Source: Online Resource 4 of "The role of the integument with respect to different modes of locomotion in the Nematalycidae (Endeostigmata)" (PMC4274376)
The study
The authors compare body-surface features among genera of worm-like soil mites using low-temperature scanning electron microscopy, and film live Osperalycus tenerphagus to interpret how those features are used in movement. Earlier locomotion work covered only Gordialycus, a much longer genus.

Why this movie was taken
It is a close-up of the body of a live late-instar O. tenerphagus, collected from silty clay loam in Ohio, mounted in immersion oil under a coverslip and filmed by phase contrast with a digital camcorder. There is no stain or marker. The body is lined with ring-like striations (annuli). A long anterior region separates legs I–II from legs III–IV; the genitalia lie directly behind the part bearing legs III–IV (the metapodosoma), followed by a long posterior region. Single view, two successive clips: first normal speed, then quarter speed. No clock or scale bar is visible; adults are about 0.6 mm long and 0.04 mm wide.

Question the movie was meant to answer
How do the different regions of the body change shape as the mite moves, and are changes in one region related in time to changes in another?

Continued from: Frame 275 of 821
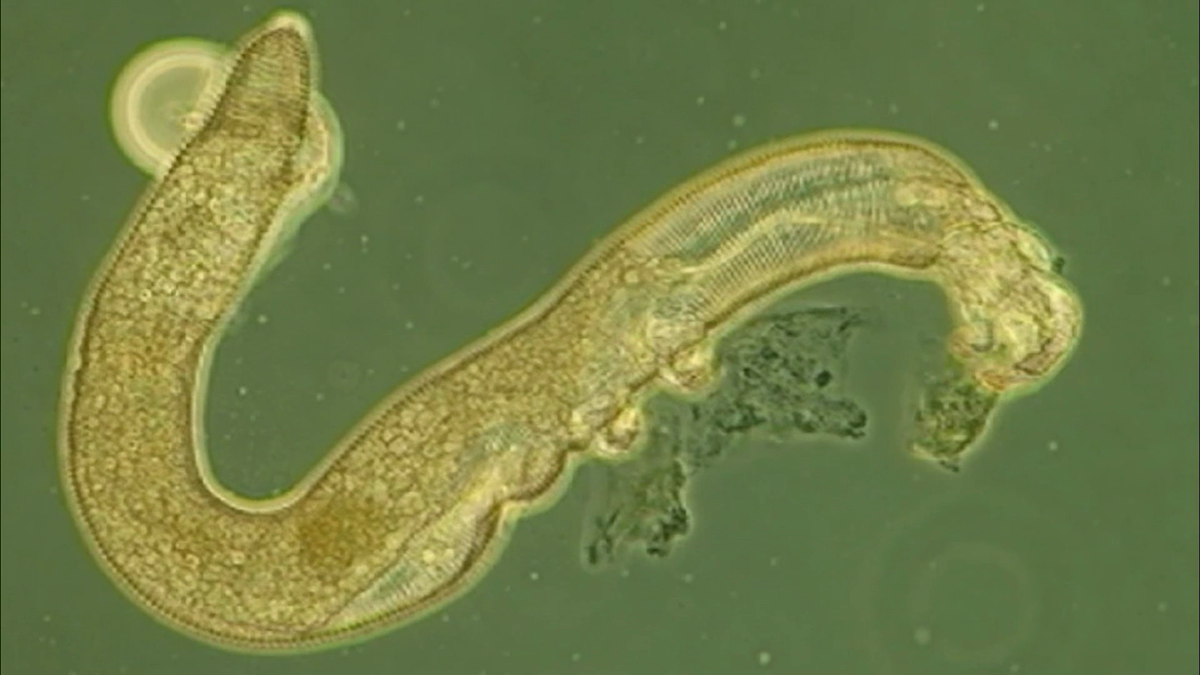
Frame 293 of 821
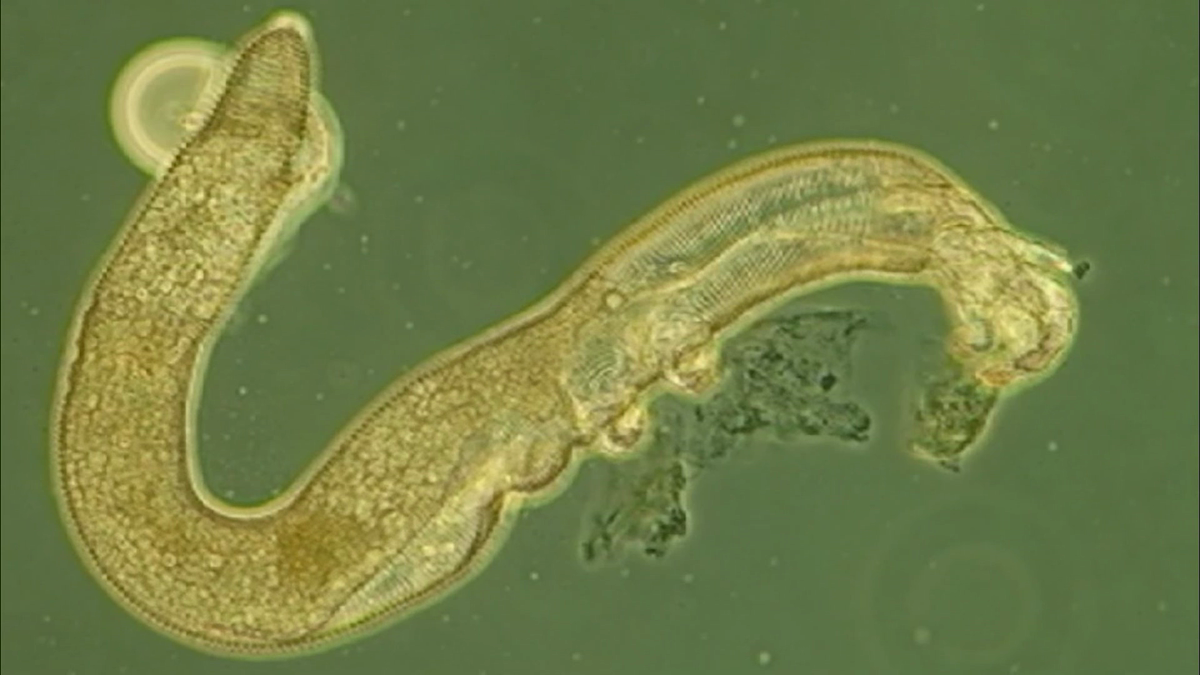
The mite keeps moving its contents tailward, emptying the metapodosoma of the granular tissue that the forward surge packed into it. The granules retreat behind legs III–IV and the refractile droplet follows them back, uncovering the clear window with curved striations above the legs. The legs shift little while the dense patch moves steadily tailward, so the middle lengthens again, and the dorsal wall above it sinks further. The window's return in the same place supports the idea that mobile contents slide past tissue fixed to the wall.

The anterior arch sinks in step and the posterior bend moves outward, with the tail tip held, so the regions remain coupled, one giving up volume as the other probably lengthens to receive it.

A front leg extends late, carrying a particle at its tip, yet the mouthparts barely move. Extension during withdrawal suggests the leg's stroke isn't simply driven by forward displacement of the trunk contents.

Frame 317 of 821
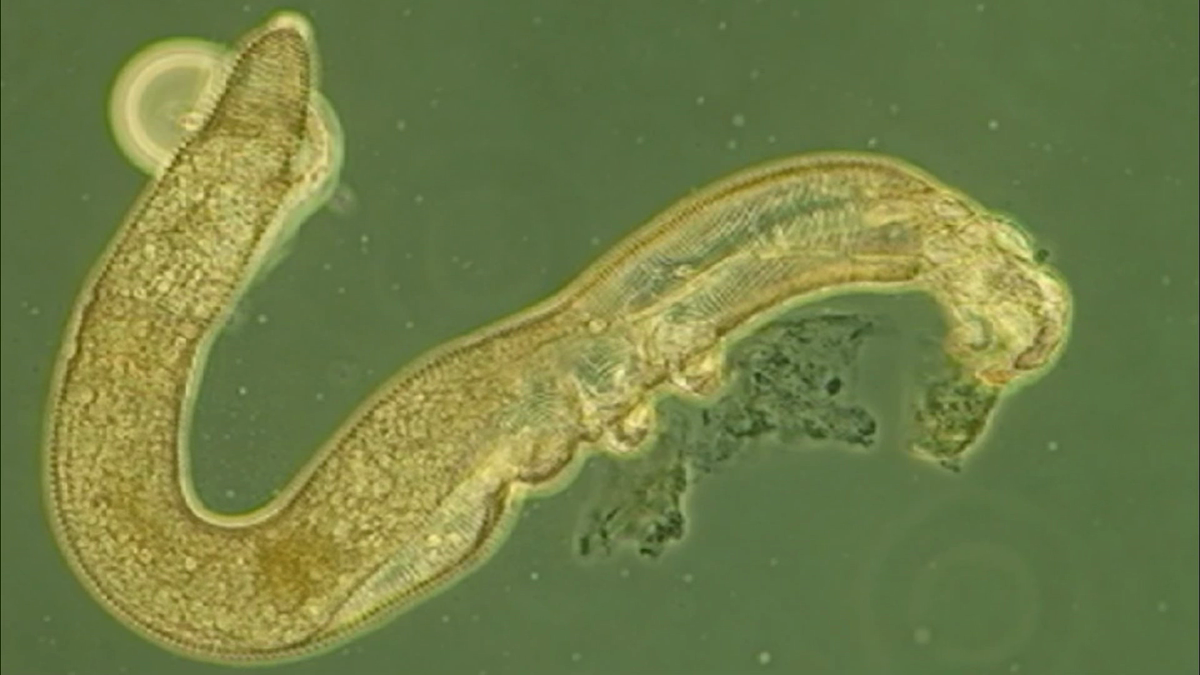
The mite keeps drawing its middle out, and the transfer of contents toward the tail now uncovers the wall behind legs III–IV as well as above them. Those legs edge only slightly forward while the refractile droplet and dense patch slide tailward, then slow markedly. Granules thin out behind the legs and a second area of curved striations becomes visible there, so the mobile tissue is probably slipping past a nearly stationary wall. The back behind the legs bows into a hump again and the trunk there gets longer, but its width does not fall.

The anterior arch sinks gradually and the region shortens while its width stays almost the same, so it gives up volume as length rather than by slimming. The posterior bend shifts outward again while the tail tip holds, extending the paired exchange between front and back.

The particle-bearing front leg stays out through the first half, then folds quickly. The mouthparts hold their place and the withdrawal is already slowing, so the leg stroke is unlikely to be driving it.

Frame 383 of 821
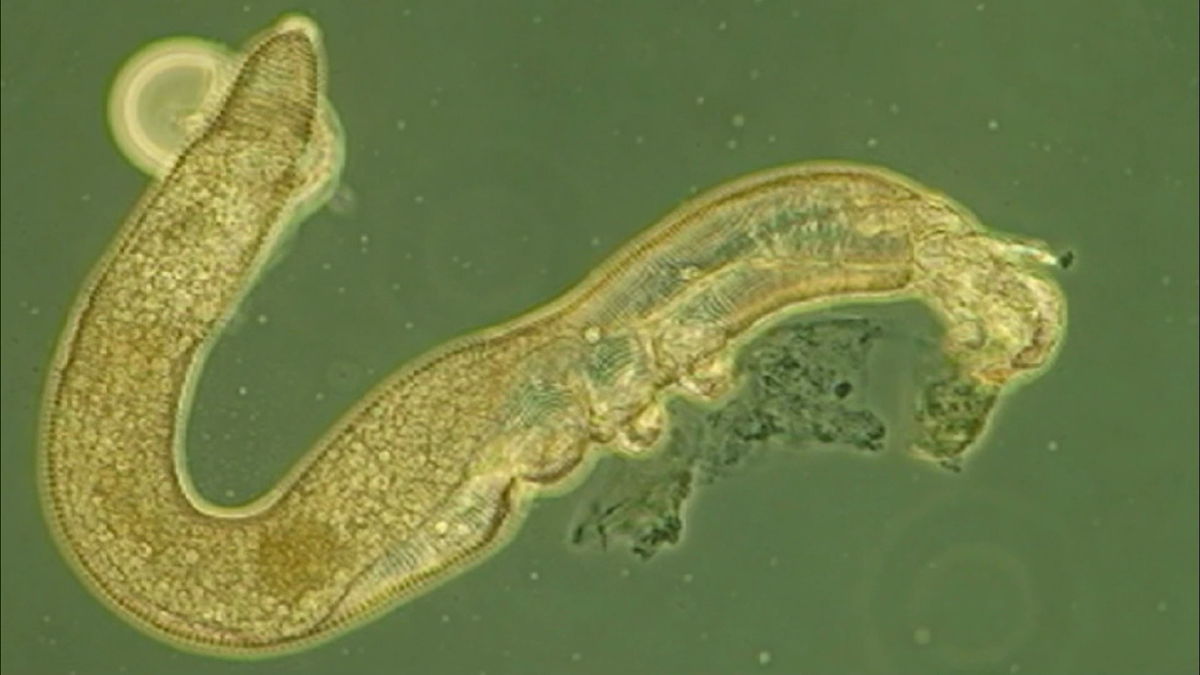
The mite is reaching the end of its withdrawal, with the middle held at nearly its full length. The dense patch stops moving tailward early on and later drifts slightly toward the head, keeping pace with legs III–IV. Those legs, and the debris touching legs III, edge forward while the front end behind legs I–II draws back a little and the anterior arch sinks. The anterior region is therefore still shortening between them, undoing the tailward slip of the legs seen during the surge. Muscle contraction there, recoil of stretched cuticle or a push from the trunk behind could each contribute.

The refractile droplet scarcely moves as the legs advance past it, and the striated windows above and behind them stay clear, supporting sliding between mobile contents and the wall. The posterior bend shifts only a little and the tail tip moves slightly, so the tail isn't a perfectly fixed anchor. The mouthparts remain against the debris.

The particle-bearing front leg extends, folds and extends again during this slow change, so its faster rhythm appears separate from the trunk's.

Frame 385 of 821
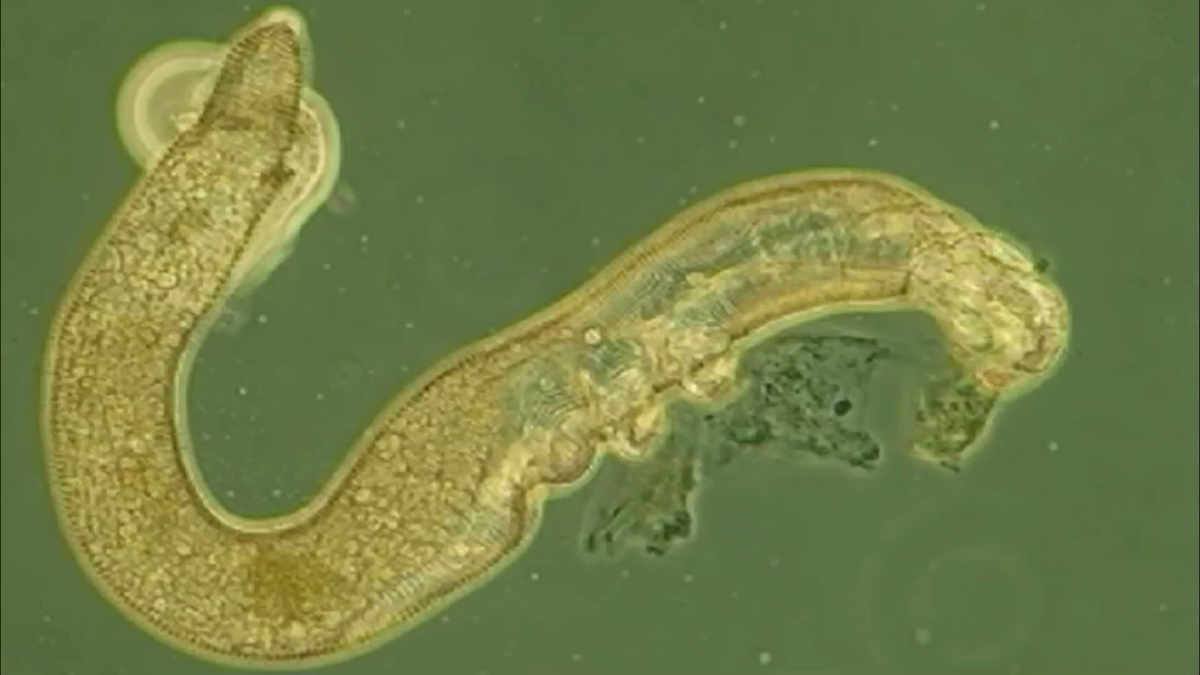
The mite appears in a new posture within a single frame, across the whole body at once. This is the cut to the second, quarter-speed clip, not a contraction. The posture is one already seen: it matches the first clip at about frame 109, just before the forward surge, down to the positions of droplet, dense patch, legs and debris. The second clip therefore returns to the same moment instead of showing the mite later, and the differences from the previous frame are a step back in time. Speeds from here should be multiplied by about four for comparison with earlier notes.

The mite is at the turning point of its cycle. The middle is at its longest, with the dense patch far behind legs III–IV and the back bowed into a hump behind them. The anterior region is at its shortest and least arched, and its contents have been withdrawn behind the legs. The particle-bearing front leg is folded. From this baseline, slow motion can show which region moves first.

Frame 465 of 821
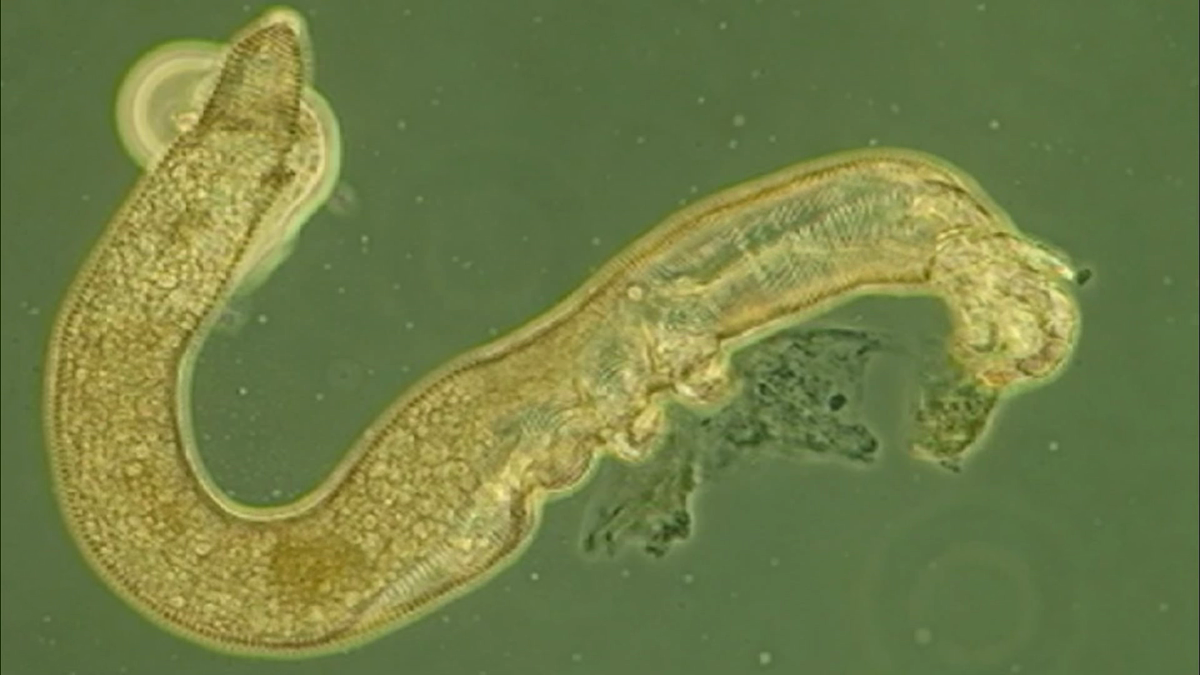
The mite starts the same forward surge as before, now seen at quarter speed; each frame matches the first clip, so this is a closer look at one event and not a second one. Contents leave the middle as the anterior region lengthens. The droplet creeps at first, then accelerates toward the level of legs III–IV. Granules fill in behind it, while the dense patch advances less than half as far. Legs III–IV and their debris slip only very slightly tailward, and the posterior bend draws inward slightly with the tail tip held.

The anterior region lengthens and arches dorsally, and its annuli become visible over a longer stretch, suggesting filling and stretching, though focus may contribute. Its front end, just behind legs I–II, moves forward from the start, in step with the droplet. The timing therefore doesn't show whether contraction behind the legs pushes first or the anterior region extends first. The mouthparts stay against the debris, so elongation sharpens the ventral flexure instead of advancing the tip.

The particle-bearing front leg extends as displacement accelerates. Rising pressure could help extend it, but its earlier strokes without a surge argue against pressure alone.

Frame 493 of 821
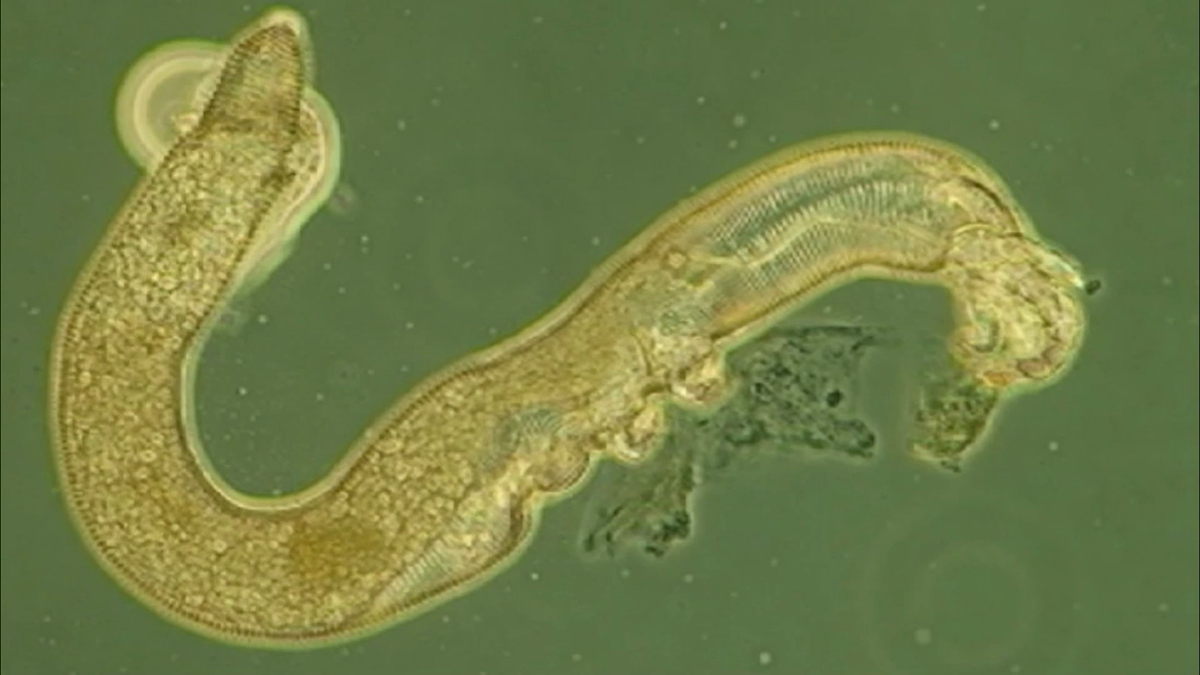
The mite carries the surge through its fastest phase into the base of its anterior region, and slow motion confirms that contents move forward faster than the body wall. The droplet passes legs III–IV and goes on beyond them, and granules follow it, covering much of the striated window behind those legs. The dense patch travels less than half as far, while legs III–IV slip only slightly and the tail tip stays put. The posterior bend draws slightly inward, so the posterior trunk probably contributes to the push.

The anterior region responds at the same time: it lengthens, both its dorsal and ventral walls arch dorsally, and its front end pushes farther over the stationary mouthparts. The droplet and that front end both pass the midpoint of their travel here, while the patch lags behind. The fine strand goes from nearly straight and indistinct to clearly kinked as the droplet gains on the front end and its span shrinks. It is going slack, which favours compression from behind over pulling by the strand, although sharper focus makes the kinks easier to see. The front leg stays extended, so the surge continues without a leg stroke.

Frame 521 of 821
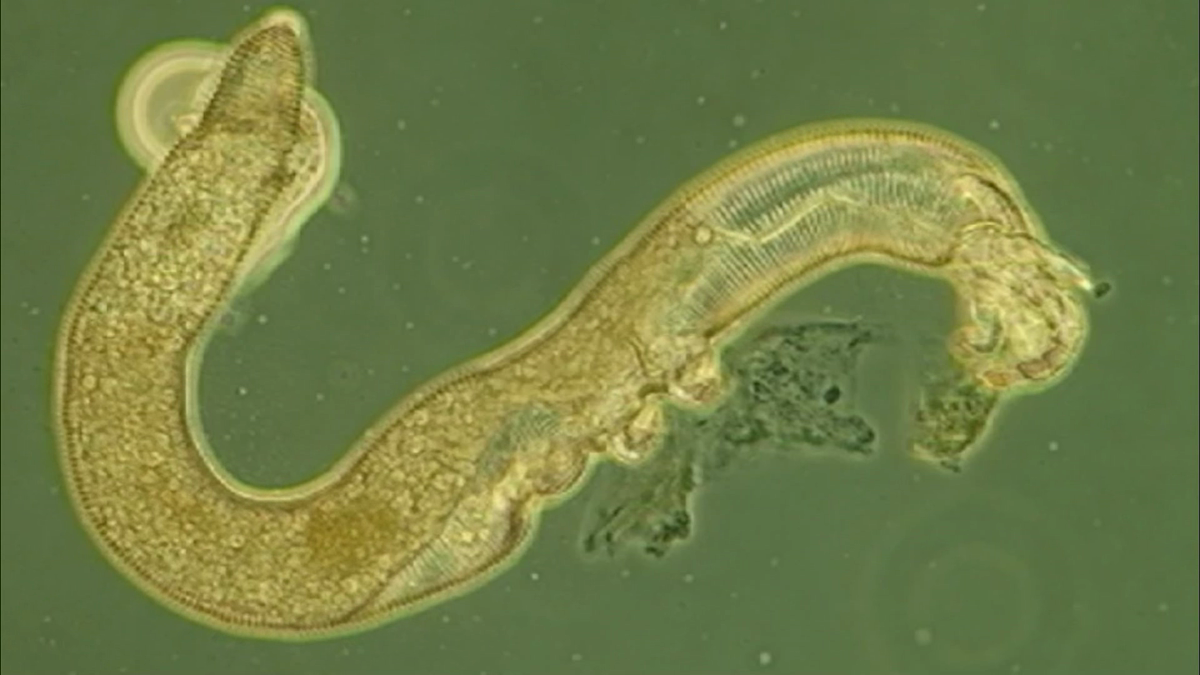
The mite's surge now draws on more of the trunk. The droplet still leads into the anterior base, but the dense patch, which had covered less than half the droplet's distance, now covers about two thirds of it and passes the midpoint of its own travel. In slow motion the displacement is thus seen to spread backward along the trunk, the patch running behind the droplet. The posterior bend draws inward and forward at nearly constant width while the tail tip holds, so posterior shortening probably adds to contraction behind legs III–IV. Those legs barely shift as granules spread over the striated window above them, again showing contents sliding past the wall.

The anterior region takes up the volume by lengthening and arching: its dorsal and ventral walls rise together, and its front end edges forward over stationary mouthparts. The droplet closes on the strand's first kink, whose zigzag sharpens, as expected if the strand is compressed from behind. The particle-bearing leg reaches only slightly farther. Oil, coverslip and debris may give the head too little grip or freedom to turn this elongation into advance.

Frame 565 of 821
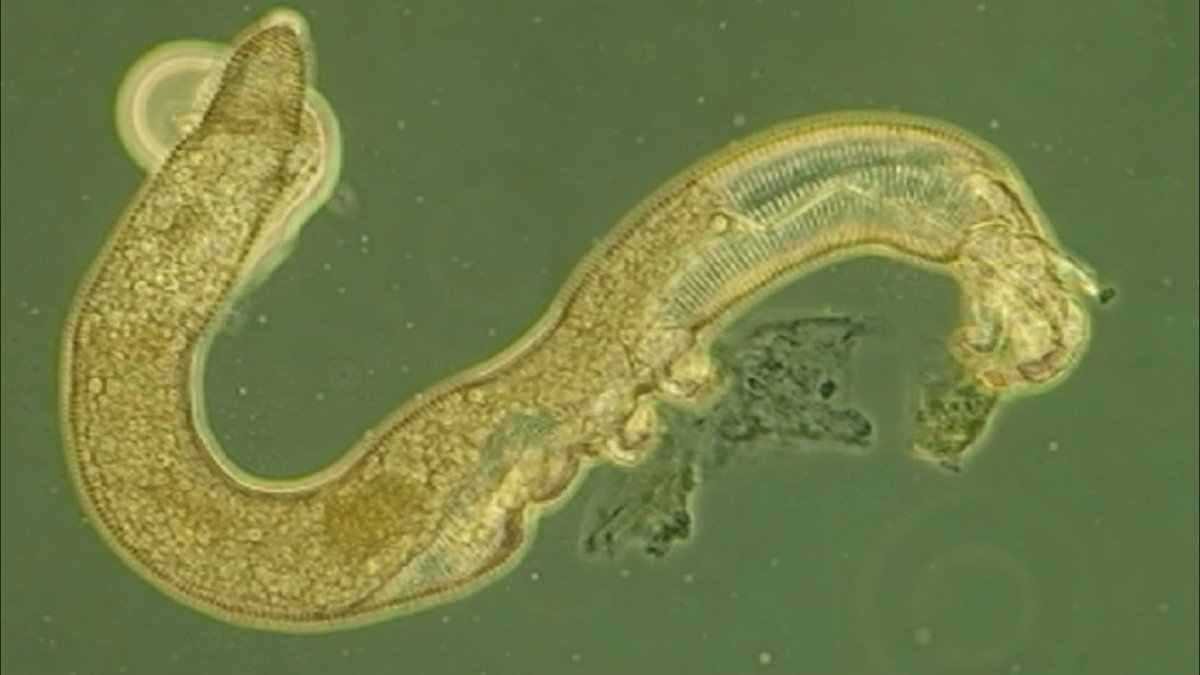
The surge is losing speed at its front while the mite keeps feeding it from behind. The droplet advances quickly at first, then slows in the anterior base. The dense patch keeps moving and now covers at least as much distance, having covered less than half earlier in the surge. Legs III–IV and their debris begin to slip tailward, legs III first and past the midpoint of their backslip, so the distance from legs to patch shrinks and the ventral fold behind the genital swelling deepens. The middle is therefore probably still shortening, and the posterior bend draws inward with the tail tip held, suggesting the posterior trunk shortens too.

The anterior region again absorbs the push by lengthening and by rising dorsally along both walls. The strand's kinks shift forward and stay sharp, as expected under continued compression. The mouthparts do not advance and the particle-bearing leg only shifts slightly. Slow motion gives the order in which regions pass the middle of their movement: anterior front end and droplet together, then the dense patch, then legs III. That is a wave of displacement passing tailward, resolved here once; as a replay it cannot show that the order is repeatable.

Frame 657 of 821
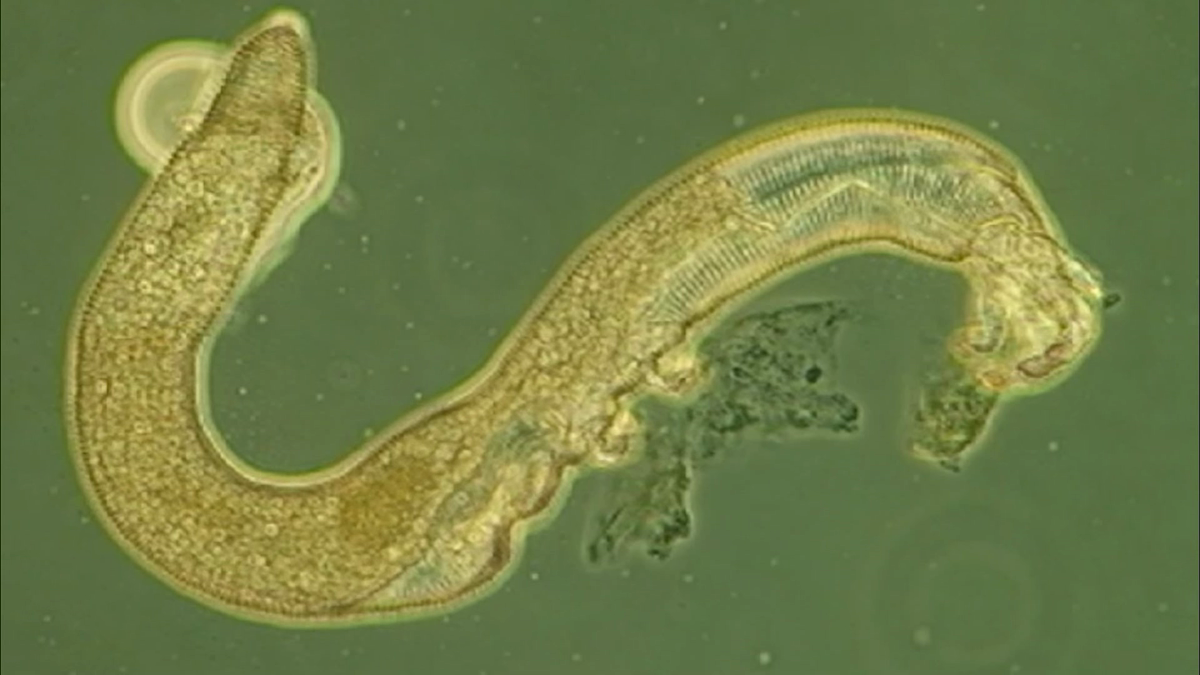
The mite is now shortening its middle from both sides. The dense patch creeps forward and stretches along the trunk, while legs III–IV, their debris and the genital swelling slip steadily tailward; legs IV lag behind legs III and pass the midpoint of their slip only here. The dorsal wall above and just ahead of the legs swells outward by a few percent, filling much of the former concavity. Deep ventral folds behind the genital swelling show a wall bunched lengthwise. Both fit longitudinal contraction, though the shortening far exceeds the thickening, so most of the displaced volume must go elsewhere along the body.

The anterior region lengthens between the retreating legs and its front end, which edges forward over stationary mouthparts. Its arch rises very little and its width holds, so the gain is now mainly in length, while granules advance dorsally into its base and crowd the strand's rear end. The legs' backslip probably reflects elongation against mouthparts that do not advance.

The posterior bend draws in slightly with the tail tip held. The front leg makes no new stroke, so the shortening proceeds without one.

